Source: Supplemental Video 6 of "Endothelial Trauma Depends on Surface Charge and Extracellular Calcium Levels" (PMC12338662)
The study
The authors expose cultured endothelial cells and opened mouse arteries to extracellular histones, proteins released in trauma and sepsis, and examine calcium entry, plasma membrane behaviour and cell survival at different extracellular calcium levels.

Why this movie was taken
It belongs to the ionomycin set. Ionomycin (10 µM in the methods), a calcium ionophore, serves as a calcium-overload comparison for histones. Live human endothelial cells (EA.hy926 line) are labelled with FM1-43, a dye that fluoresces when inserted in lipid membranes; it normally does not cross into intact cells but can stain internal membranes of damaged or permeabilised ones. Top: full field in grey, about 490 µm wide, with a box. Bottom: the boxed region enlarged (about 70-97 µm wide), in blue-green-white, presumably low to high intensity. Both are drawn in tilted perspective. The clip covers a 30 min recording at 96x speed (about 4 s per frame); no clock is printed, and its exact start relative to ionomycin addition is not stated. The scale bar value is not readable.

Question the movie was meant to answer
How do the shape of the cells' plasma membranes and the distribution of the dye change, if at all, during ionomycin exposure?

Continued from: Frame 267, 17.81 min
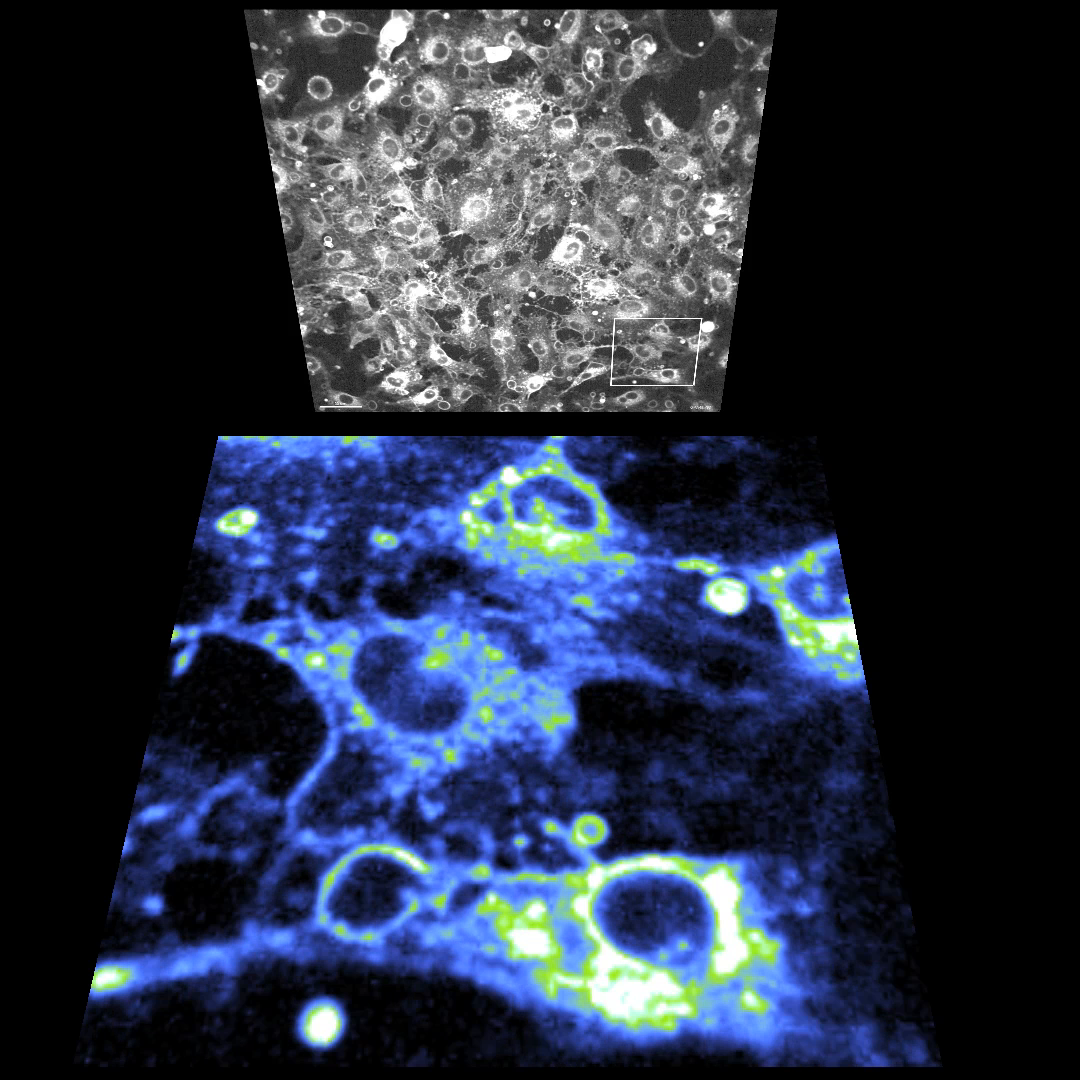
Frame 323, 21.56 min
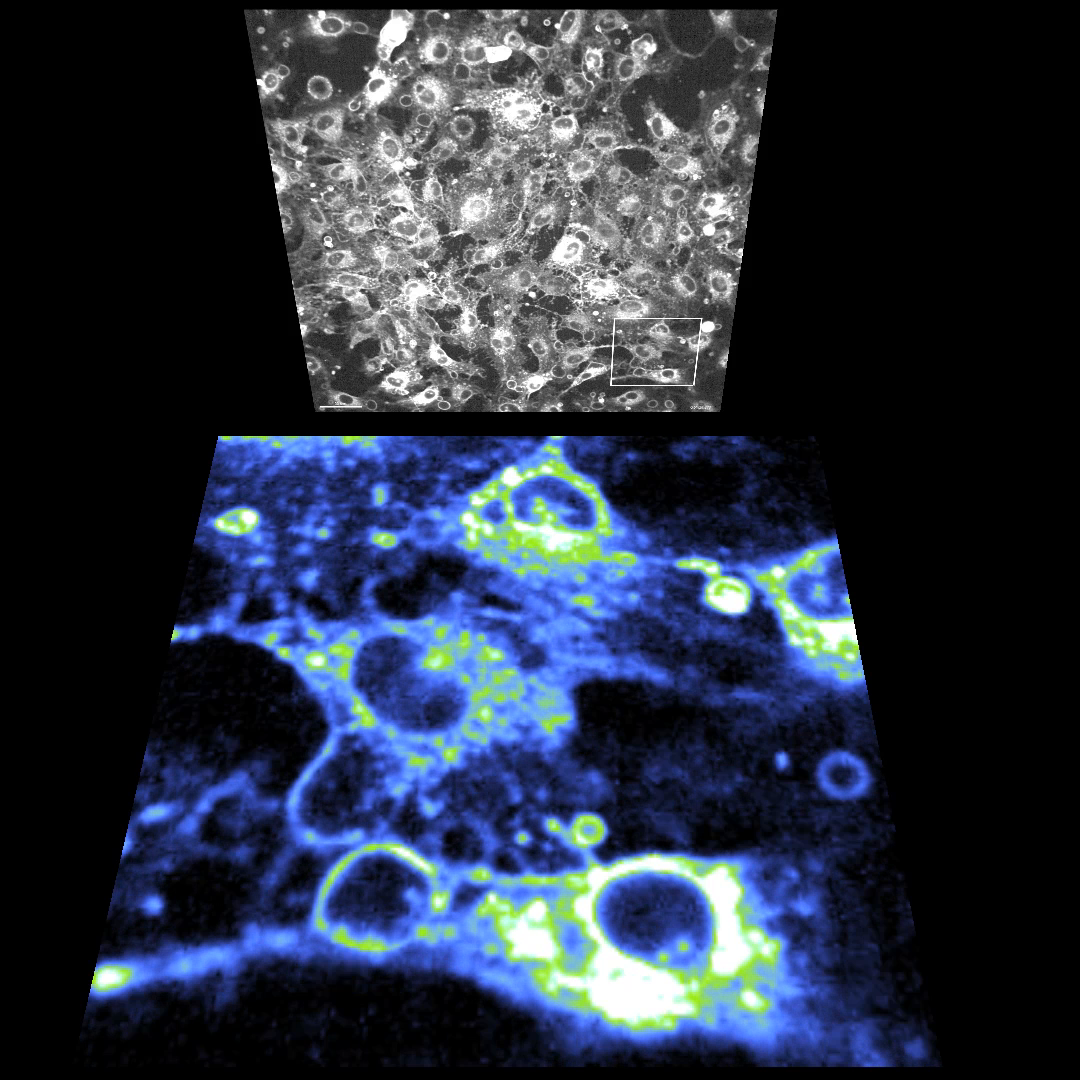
The thin membrane of these cells is now ballooning at more than one site, which strengthens the bleb reading. The lower cell's bulge widens slowly to about 14-15 µm, and its FM1-43-lined rim fills in on the side facing the cell body. The central cell's margin along the left gap, nearly straight at 17.81 min, advances about 0.8 µm into the gap and becomes a smooth outward curve. It does so steadily, already rounded at its lower end by 19 min, so the straight edge I noted earlier was probably a stage in this bulging. Probably, calcium-weakened cortex lets internal pressure push membrane out; thin-sheet remodelling remains possible.

A faint spot near 17.9 min over the dark area beyond the lower cell opens into a ring and widens from about 3.5 µm at 19.1 min to 5-6 µm, almost in place. It is probably a bleb rising from a thin sheet; a settling vesicle could also come into focus here but would not so readily keep widening.

The loose vesicle drifts to the large bulge, touches its rim from about 20 to 21.2 min, then vanishes; it may have left focus, and fusion is not shown. The lower cell's perinuclear membranes brighten further while its nucleus stays largely dark, still without evidence of rupture.

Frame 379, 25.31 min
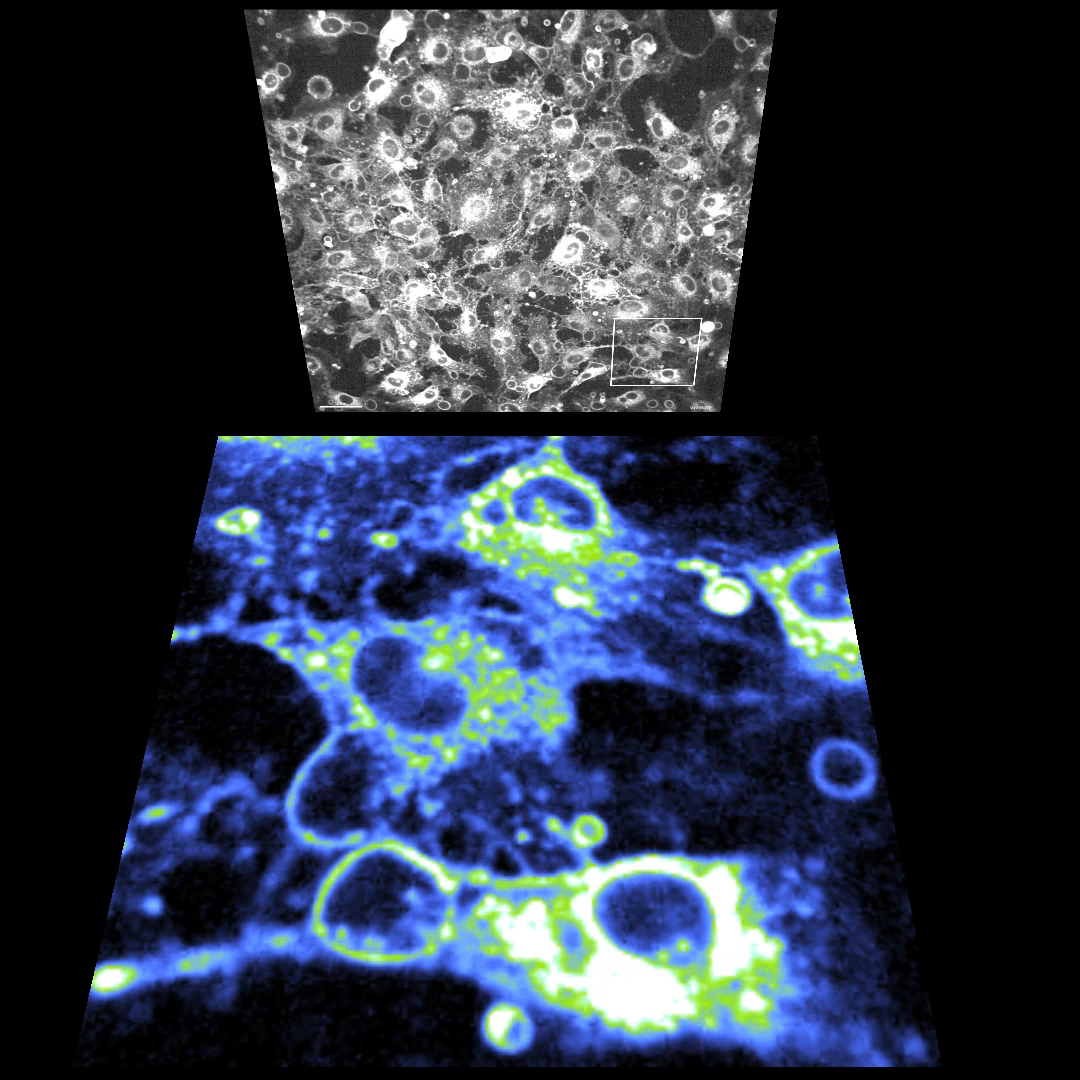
The blebs are probably still inflating, slowly and without retracting, and another is forming. The lower cell's bulge is now about 16 µm across; its FM1-43 rim closes almost completely on the side facing the cell body, and its lower wall bows beyond the thin process that once bounded it. A hole in the sheet would not readily push that margin outward, so a bleb, or less likely a swelling vacuole, fits better. Grainy FM1-43-stained material lies inside it, toward the cell body. The central cell's bulge advances about another micrometre into the gap. The isolated ring beyond the lower cell widens from about 5.5 to 7.4 µm almost in place, as a swelling bleb would. Beside the upper cell, a curved membrane edge emerges from about 24 min and encloses a dark space by 25.3 min.

In the wider field, a rounded cell begins to fill with FM1-43 near 24.9 min and brightens steeply, probably because its membrane has become permeable.

A separate body about 5 µm wide enters the lower gap from outside by 24.7 min and approaches the lower cell. No shedding is seen.

The lower cell's perinuclear signal is now too saturated to judge further loading. Signal over its nucleus rises modestly but stays low; this could be haze from the bright cytoplasm or slight entry, but not flooding.

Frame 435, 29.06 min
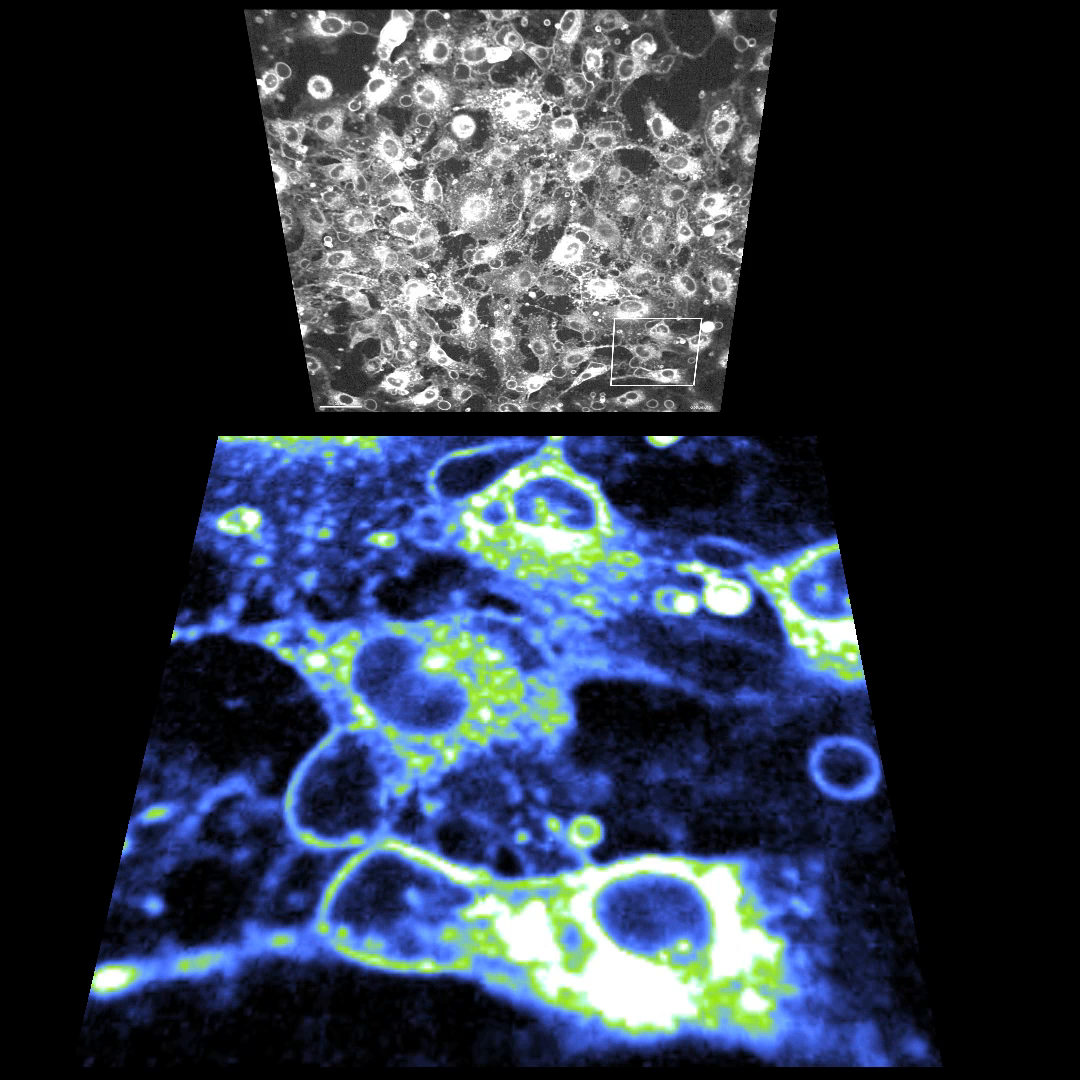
Two rounded cells in the wider field probably lose membrane integrity: one, already filling at 25.31 min, stains strongly with FM1-43 by 25.8 min, and the other starts abruptly near 27.9 min and is bright by 28.8 min. Both first leave a darker centre. Such filling within about a minute suggests permeabilised membranes admitting dye to internal membranes, unlike the slow loading of the lower enlarged cell. Signal over that cell's nucleus creeps up but stays low, perhaps as haze from its bright cytoplasm.

That lower cell's bulge lengthens toward the cell body to about 19 µm. Its inner wall persists as a thin, beaded line until about 28.3 min and is lost by about 29 min, while its outer rim persists and its lower wall runs smoothly into the cell. It now looks open to the cytoplasm, which favours a bleb and weakens the vacuole reading, though the dividing membrane may have left focus.

Blebbing probably spreads: the curved membrane beside the upper cell sharpens into a smooth rim, and a new loop rises from the process of the neighbouring cell at the region's edge, clear by 26.2 min and up to about 9 µm long. The isolated ring widens slightly to about 8 µm, while the central cell's bulge nearly stops advancing. Loose vesicles drift past the upper cell and around the bright tethered body; none visibly buds off.

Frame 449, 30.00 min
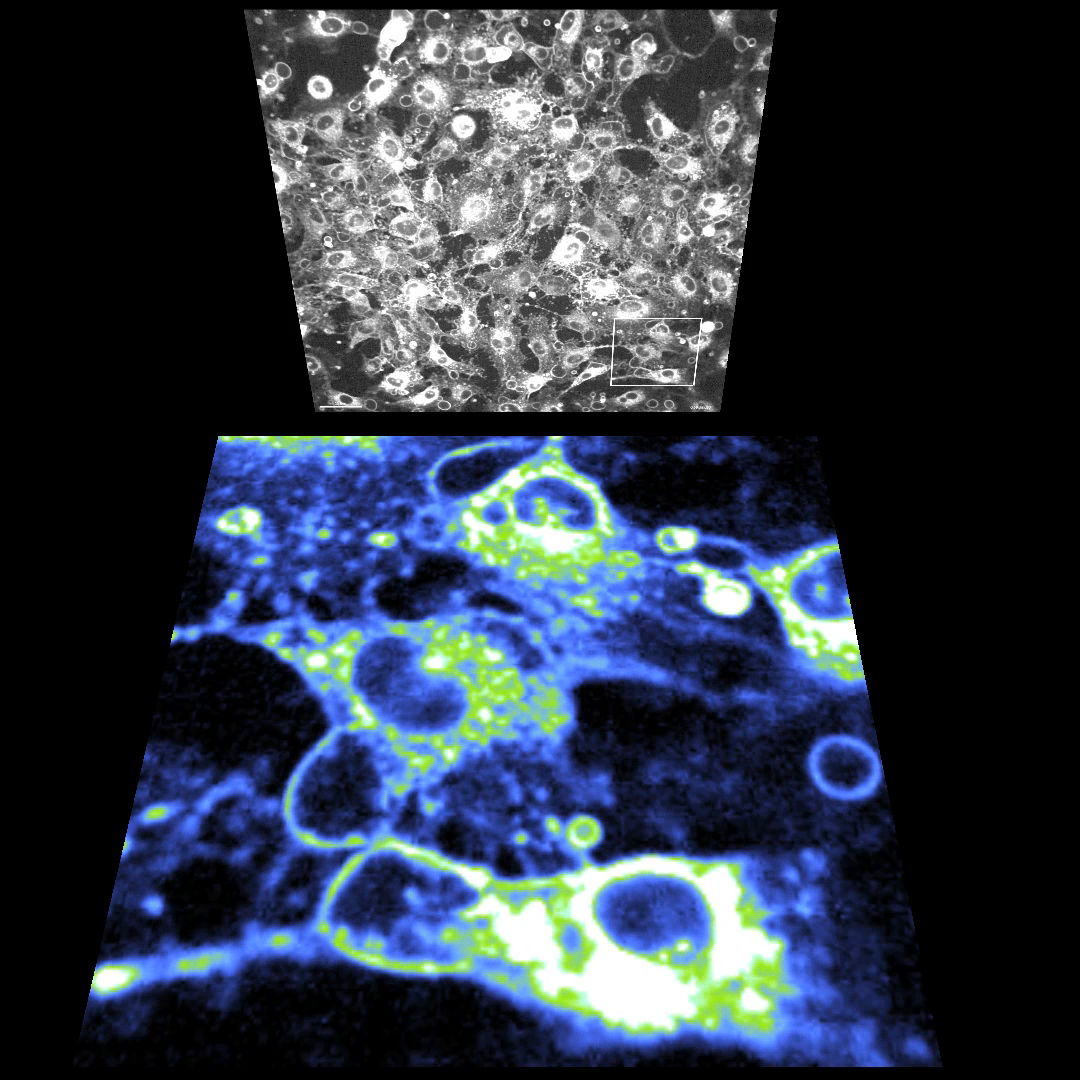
The blebs have reached a slow, sustained state. Over this last minute the bulges of the lower, central and upper cells and the isolated ring hold their size, and none retracts. Blebs are thought to retract when a cortex reforms inside them and pulls the membrane back (PMC4632591), so that repair is probably weak or absent here. Grainy FM1-43-stained material remains inside the lower bulge, on the side toward the cell body. It was already there before the inner wall disappeared, so it is consistent with cytoplasm in a bleb but does not show cytoplasm entering through the new opening.

A joined pair of loose vesicles closes on the bright tethered body, overlaps the process beside it as a single bright blob at about 29.5-29.7 min and emerges on the other side by 29.8 min. It probably passed over the process in the medium, so this is drift, not fusion or budding.

The enlarged nuclei stay mostly dark. Over 30 min, most cells here stay spread while membrane bulges form and internal membranes load dye, and only a few fill abruptly. This fits calcium overload, but without an untreated comparison the movie cannot attribute it to ionomycin.

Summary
Endothelial cells keep cytosolic calcium low by pumping it out across a tight plasma membrane, while cortical actin holds that membrane in shape. In lymphoma cells, ionomycin disrupts the actin cytoskeleton within 10 min (PMC3918691); internal pressure can then inflate blebs. Calcium and actin were not imaged here, so that mechanism is inferred.

For about 10 min the enlarged cells stayed spread, while FM1-43 accumulated around their nuclei, most strongly in the lower cell. Elsewhere, probable blebs began much earlier: one ring emerged beside a cell within 2.5 min, and others followed singly. From 12.8 to 14.1 min, a membrane edge on the lower cell's process rounded into a ring. It grew to about 16 µm by 25.31 min, then appeared open to the cytoplasm by about 29 min. The central cell's margin bulged gradually from about 17 to 25 min, and a membrane curve emerged beside the upper cell from about 24 min. None retracted by 30 min. Similar rings became more common across the field. Two rounded cells began filling abruptly with dye at about 24.9 and 27.9 min, probably through permeabilisation, while the enlarged nuclei stayed mostly dark.

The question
The movie answers partly. In the enlarged region the plasma membrane changes from flat sheets and thin processes (0.00 and 8.24 min) to large, smooth, sustained bulges, most likely blebs (14.06, 25.31 and 30.00 min). FM1-43 shifts from weak edge and cytoplasmic staining to dense perinuclear staining, while continuing to outline bulges and mostly sparing nuclei. In the lower cell internal staining rises before the bulge forms, but the early rings elsewhere show that this order need not be general. The cause is not clear. Without an untreated control or a known addition time, ionomycin cannot be separated from ordinary dye uptake over time. A single plane also leaves some bulge connections uncertain, and no shedding was seen.

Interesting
1. The central cell's edge reverses curvature: it arcs around the left gap at 8.24 and 14.06 min, nearly straightens by 17.81 min and bows into the gap by 21.56 and 25.31 min, moving about 2-3 µm in all. This could mean that pressure overtakes cortical tension. I am confident of the shape change, but not of its cause. Imaging actin during myosin inhibition or osmotic shifts would test it.

2. The lower bulge loses its inner wall near 29 min, yet grainy material lies inside it by 25 min, before the wall goes. It may be a bleb joined to the cytoplasm all along, out of plane, although a vacuole fusing with the surface or a focus change remains possible. My confidence is moderate to low. Z-stacks with a cytosolic marker would tell.

3. Neighbouring cells load dye very unequally, and the two rounded cells fill abruptly. Endocytosis, slow leakage, rupture and passage through cation channels, which FM1-43 can permeate in sensory neurons (PMC1779769), may differ between cells. Brighter surface rims could also partly reflect lipid scrambling, since FM1-43 brightens with phosphatidylserine exposure in Jurkat cells (PMC1624827). I am confident of the difference, not the routes. Calcium imaging with an impermeant nuclear dye, annexin V, endocytosis blockers and an untreated control would separate them.

